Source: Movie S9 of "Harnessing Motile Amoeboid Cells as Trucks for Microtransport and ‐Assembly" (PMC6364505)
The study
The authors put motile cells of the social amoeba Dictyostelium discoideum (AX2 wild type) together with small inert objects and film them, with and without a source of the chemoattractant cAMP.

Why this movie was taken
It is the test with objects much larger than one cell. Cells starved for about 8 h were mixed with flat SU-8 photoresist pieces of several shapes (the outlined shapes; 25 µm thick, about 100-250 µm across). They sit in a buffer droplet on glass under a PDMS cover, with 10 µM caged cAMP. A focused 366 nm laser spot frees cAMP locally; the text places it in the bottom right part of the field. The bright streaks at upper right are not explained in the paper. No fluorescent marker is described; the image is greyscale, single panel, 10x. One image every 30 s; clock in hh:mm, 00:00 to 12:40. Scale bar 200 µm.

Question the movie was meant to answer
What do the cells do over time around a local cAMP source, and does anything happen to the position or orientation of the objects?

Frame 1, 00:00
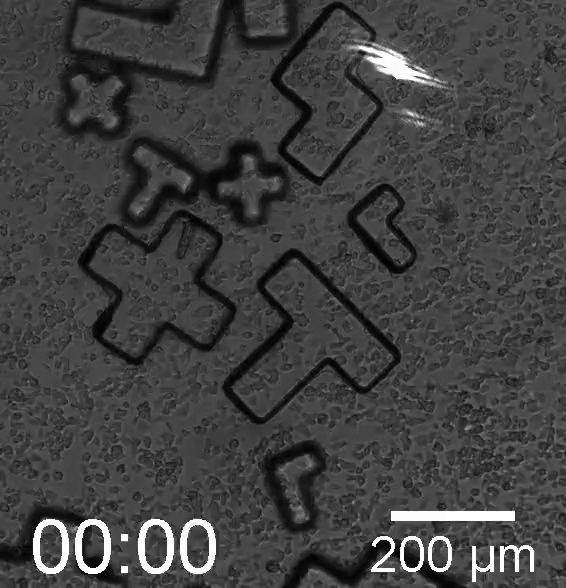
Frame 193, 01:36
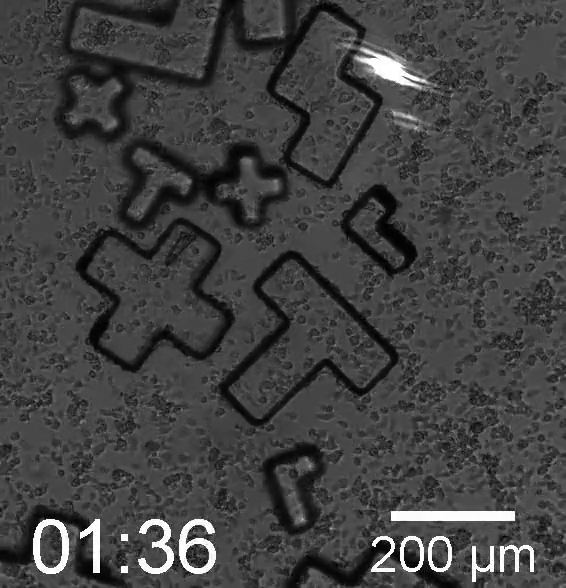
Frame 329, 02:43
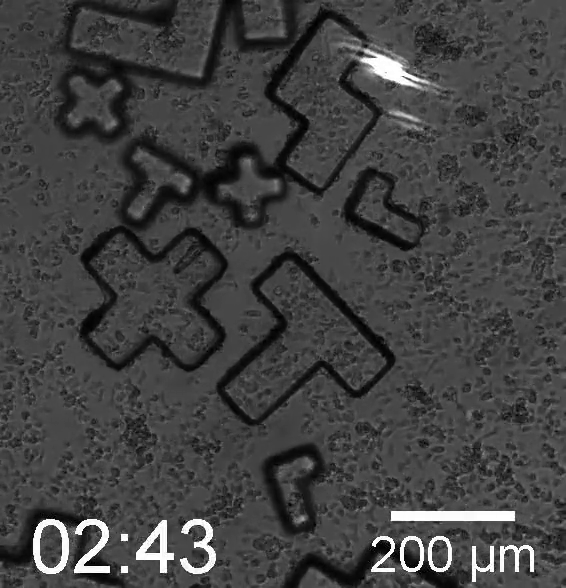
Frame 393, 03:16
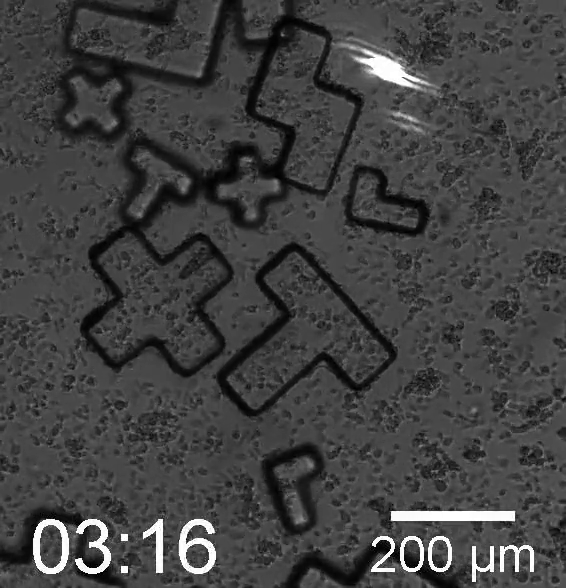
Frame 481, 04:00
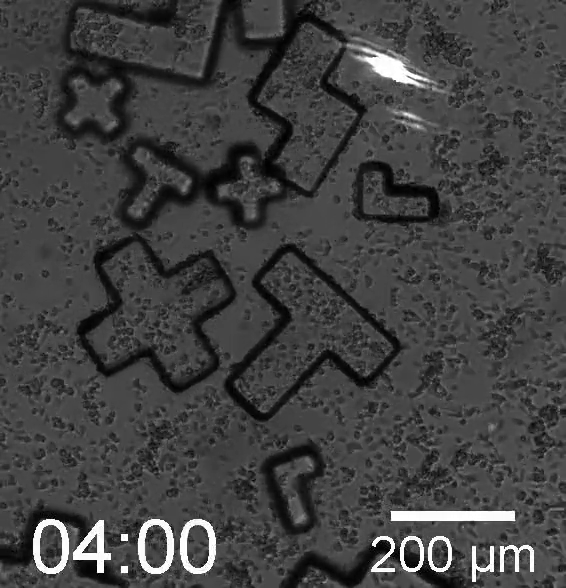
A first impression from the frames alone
Plates appear to load up with evenly spread cells while cells outside clump, before sustained transport begins. Seen: early on, the plate interiors hold scattered cells much like the open glass. By about 05:00-06:30 the T and cross are visibly fuller, with cells fairly evenly spread. The neighbouring glass and the pocket enclosed by cross and T stay sparse, and open areas hold clumps. Directed plate travel follows. The notes treat cell cover mostly after transport starts. Inference: contact with a second surface or confinement under a plate may retain cells and hinder clumping, so a plate recruits its own carriers. A local difference in oxygen or secreted signal under the plate is another possibility.

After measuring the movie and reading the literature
Loose plates gain amoebae before travelling
In one movie, the area covered by two of three large loose plastic plates fills with an even layer of amoebae over about four hours while the surrounding glass thins out and its cells clump; the third regains its starting cover, and it is untested whether this layer is what later moves the plates.

Starved Dictyostelium on open glass first sit singly, then gather in loose clumps, and stream from about 06:45. In between, cells in the footprints of loose SU-8 plates behave differently. What cannot be tested here comes first: there is no depth information, no edge crossings were tracked, and no other movie has a comparable waiting phase. The cause is open.

I segmented T, cross and Z and compared each with glass windows of its own shape in the same frames. Cover goes from 0.72 to 0.94 in T and 0.66 to 0.93 in the cross. Z dips to 0.61 and returns to its starting 0.82. All 180 windows lost cover, and their late maxima are 0.73-0.80. So 2 of 3 plates fill beyond their start, and 3 of 3 gain relative to glass. Cells inside are more even than in windows at 5.3-5.8 h (CV 0.12-0.18 versus 0.26-0.52), and the pocket between cross and T stays sparse (0.38). The small loose L could not be counted.

It is not an optical effect. The rise holds at four thresholds, interior cells are as sharp as outside ones, and the cross later empties to 0.08-0.13.

Two plates that never move give only a partial control. The big L does not fill and shows clumps, but it keeps its cells slightly better than any matched window (+0.07 versus +0.06). The small rectangle loses cover, but its windows vary too much to be decisive. They probably sit higher in the tall chamber; this was not measured.

Glass within about 35 um of T and cross is depleted by 2 h, and one clump attaches to the cross rim and shrinks, suggesting capture. Yet the belt precedes filling, partly refills, and is mildly present at a fixed plate; no inward front was found. Retention between two adhesive surfaces is my best explanation, about 50%. A shift between top and underside, or local chemistry, remains possible; covered colonies are known to flee low oxygen, the opposite direction.

That plates recruit their own carriers is not supported. Before 6 h speed does not follow cover significantly, plates wander before they are full, and fast travel starts as the whole field streams.

S10's clear T does not fill, but chemotaxis there starts within an hour. The source paper, the nearest opened work, reports adhesion and carrying but not this build-up; ten searches found none. A real, modest finding from one movie.

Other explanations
1. Visibility change only. Against: threshold-independent, stable contrast ratio and sharpness, later emptying. About 0.05.
2. Shift between layers: cells on top of a plate moving underneath, or cells climbing onto its top. Some early interior cells look faint. Sharpness argues against a layer 25 um out of focus, but 10x transmitted light cannot settle it. About 0.22 as a major contributor.
3. Attraction to the laser-side cAMP source (dot just east of T, Fig. 3A). East glass does not gain and the farther cross gains as much as T. About 0.08.
4. Local chemistry under a plate (oxygen, trapped signal). Not excluded; it could also explain the mild retention under the big fixed L. Covered colonies are known to leave low oxygen, the opposite direction. About 0.12.
5. Division under plates. Unlikely in starved cells; below 0.03.
6. Plate load causes transport. The test came out unsupportive: cover-speed rank correlation before 6 h is T 0.30 (p 0.34), cross 0.50 (p 0.10), n 12 each; Z could not be computed. Including up to 7 h it is T 0.52 (p 0.06), cross 0.66 (p 0.01), but both rise with time and the whole field starts streaming at 6.5-7 h. Plates already moved at up to 35 um/h (T, cross, Z) and the small L at 90 um/h before that.

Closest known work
Nearest: PMC6364505 (source, opened). Same: cells stick to SU-8 and other cargo without specific adhesion; groups carry plates; clusters form at object edges. Left as new: an hours-long, even build-up within the outline of loose plates, relative to matched glass, before streaming (2 of 3 above start, 3 of 3 relative to glass).
PMC8378850 (opened, passages): covered Dictyostelium colony, about 50 um gap, moves outward from low oxygen; opposite direction, cells not squeezed.
PMC7849737 (opened, passages): more confined developed cells migrate more slowly in narrow channels; possible basis for retention, but no accumulation under a free object.
PMC4172474 (opened, passages): adhesion to the substratum falls at least 10-fold by 6 h of development; no second surface.
PMC9197732, PMC5051935: found, not opened.
Ten searches of open PMC titles and abstracts found no report. Cell trapping at micropillars is recalled, not retrieved, and could reduce novelty.

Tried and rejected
First detector too permissive; replaced by stricter thresholds and a sweep. A check printed nothing. Inward filling front: not found. Whether interior cells ride with plate or glass: undecided, steps too small. Speed versus load: not significant before streaming; Z failed. Automatic pocket segmentation failed, replaced by a distance mask. Rim-width line across Z misplaced and ignored. The fixed rectangle, which looked like a strong control in a check, proved too small when matched windows were added and is downgraded. The earlier claim that all loose plates fill is narrowed.

